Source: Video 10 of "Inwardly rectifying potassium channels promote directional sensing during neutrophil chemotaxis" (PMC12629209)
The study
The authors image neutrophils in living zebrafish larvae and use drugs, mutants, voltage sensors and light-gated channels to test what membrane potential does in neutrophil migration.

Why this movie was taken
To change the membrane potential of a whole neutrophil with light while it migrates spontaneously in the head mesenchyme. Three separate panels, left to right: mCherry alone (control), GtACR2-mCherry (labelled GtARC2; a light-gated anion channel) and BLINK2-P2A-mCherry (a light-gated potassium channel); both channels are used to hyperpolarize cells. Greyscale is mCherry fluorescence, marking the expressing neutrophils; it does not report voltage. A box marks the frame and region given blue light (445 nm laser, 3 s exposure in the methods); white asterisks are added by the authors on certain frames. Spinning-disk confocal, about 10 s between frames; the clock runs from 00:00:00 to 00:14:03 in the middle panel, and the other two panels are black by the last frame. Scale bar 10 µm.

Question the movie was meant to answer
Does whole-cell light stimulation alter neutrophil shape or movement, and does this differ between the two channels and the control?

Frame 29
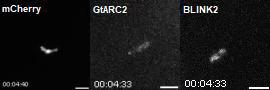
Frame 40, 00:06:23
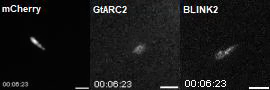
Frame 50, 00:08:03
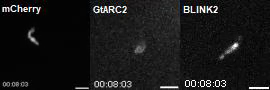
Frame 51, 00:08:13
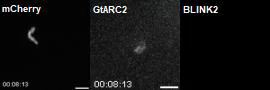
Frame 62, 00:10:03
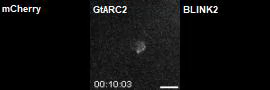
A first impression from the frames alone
Reversible arrest lasting about 6 min after a 3 s anion-channel stimulus. Seen: the cell was crawling until it was boxed at 04:10. It barely translocates from 04:13, is compact by 05:33, and sends out a new arm only from about 10:23. Known: GtACR2 normally closes within about a second of light off. Inference: a slower variable probably holds the arrest, such as chloride redistribution, cell volume, calcium, or lost PI3K/Rac front signalling. The control kept crawling after light and the BLINK2 cell soon protruded again. Limits: one cell, strong dimming after light, and a spontaneous pause or sublethal photodamage remain possible.

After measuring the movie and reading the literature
Three-second light flash halts neutrophil six minutes
One zebrafish neutrophil carrying a light-gated chloride channel stopped at a three-second blue flash, rounded up, and sent out a clear new arm only six to seven minutes later, longer than the two to three minutes its paper reports, but with a single cell that the flash also strongly dimmed, the cause cannot be told.

What cannot be tested comes first: there is one GtACR2 cell, no non-conducting channel, no measured light dose and no voltage or chloride signal. The arrest can be checked; its cause cannot.

Neutrophils crawl by extending a front and pulling in a rear. In this cell (1 of 1) the front, advancing until the flash at 04:10, is stationary from 04:13 and then retreats about 3 um, while the rear retracts for about 80 s; by 05:33 the cell is compact. Centroid speed drops from a median 3.9 um/min to 0.25-1.0. A hint of extension appears at 10:23-10:33 and a clear arm at 11:03. The arrest lasts about 6-7 min and is reversible.

Several measurements weaken the reading that channel current causes it. The flash removed about 60-65% of this cell's fluorescence with background unchanged; the other two cells did not dim comparably. The schematic labels the tag tdTomato, the legend mCherry, so the control may not match and photodamage stays open. Still periods are common: 3 of 3 panels have one of 120-180 s before light, and the BLINK2 cell was rounded in its own. V8's cell went 230 s without translocating, though protruding. The mCherry control was still for 50 s right after its flash, then crawled on; a reviewer had noted an apparent control stall in the earlier video. The BLINK2 centroid moved quickly before a 120 s rest. A short arrest followed by an ordinary pause could therefore give 6 min, although no other still period measured reaches 300 s.

The paper already reports the arrest: N = 20 per group, recovery in 2-3 min, no count of stalled cells. Fig. S3F ends at 43 s. This example takes two to three times as long as stated; that mismatch is all that is left as new.

Rapid GtACR2 closure is established knowledge I did not confirm. If it holds, lost polarity and a wait for a new front would suffice; chloride, volume, calcium and front signalling are untested. Even the sign is open: GtACR2 depolarises high-chloride compartments, and in zebrafish neurons its after-effect is rebound, not silence. 

My weights: channel-driven arrest with slow repolarisation 45%, photodamage 30%, pause 20%, imaging loss 5%. Arrest durations for the 20 cells and a non-conducting GtACR2 with the same tag would decide.

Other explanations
(1) Sublethal photodamage, about 30%. For: only this cell dimmed; the schematic labels its tag tdTomato, the legend mCherry, so control and test fluorophores may differ. Against: it recovers and crawls; mCherry, BLINK2 and the CoChR cells in V7-V9 show no comparable whole-cell loss, although in those three only small regions were lit. Dose is nominally equal, not measured. (2) Spontaneous pause, alone or added to a brief arrest, about 20%. For: 3 of 3 panels hold still periods of 120-180 s before light; the BLINK2 cell was rounded and still for at least 150-180 s unprovoked; V8 was still for 230 s. A 2-3 min arrest plus one such pause gives 6 min. Against: onset coincides with the flash and 300 s or more exceeds every still period measured (longest fully rounded one 180 s, truncated). (3) Dimming or focus hides thin protrusions, about 5%. For: signal is at about a third, with a rebound in 30 s that a focus change could give. Against: arms at the same brightness are visible later, and rear and centroid also stop. Separate mechanistic alternative within the best explanation: GtACR2 may depolarise rather than hyperpolarise, as it does where internal chloride is high (warning). High chloride in neutrophils is from memory; searches 18 and 36 gave no usable source. The Fig. S3 title says depolarization where the text says hyperpolarization, which may only be a typing error.

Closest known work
Nearest: PMC12629209 (source, opened by keyword): same cell and same reversible arrest, stated as 2-3 min. Left as new: only that this example takes 6-7 min. PMC5670698 (opened by keyword): GtACR1/2 in zebrafish spinal neurons; silencing in light, then a rebound of movement at light off (calcium rise shown for GtACR1); seconds, opposite after-effect; warns of depolarisation at high chloride. PMC6130974 (opened by keyword): GtACR2 depolarises axon terminals with high chloride; no migration. PMC7408270 (opened by keyword): halorhodopsin polarisation increases C2C12 migration through calcium entry; different tool, cell and direction. PMC8718804 (opened by keyword): blue light alone changes PC3 cell motility; supports photodamage as a rival only in principle. PMC5668261 (opened by keyword): engineered anion channels, no GtACR2 closing value found. PMC11219036 (search opening only, not opened): ion transport and swelling speed up neutrophil migration.

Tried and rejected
Gain or display change as the cause of dimming: rejected, background constant. Frozen frames: rejected, frame differences never fall below 5.7. Frame 26 brightness: dropped, the box is counted in it. Front positions at frames 58 and 61: dropped as specks. CoChR movies as matched light controls: rejected, they light only part of a cell; box-region brightness there is confounded by cell movement and box lines, so whole-cell totals were used, and the V8 total rises after light (17,100 to about 26,000), unexplained. V6 brightness: ASAP3 falls from frame 2 (box-inflated) to frame 3 and partly returns; not used for motility. Searches for neutrophil chloride (18, 36) and BLINK2 persistence (24) gave no usable open source; no conclusion rests on them.

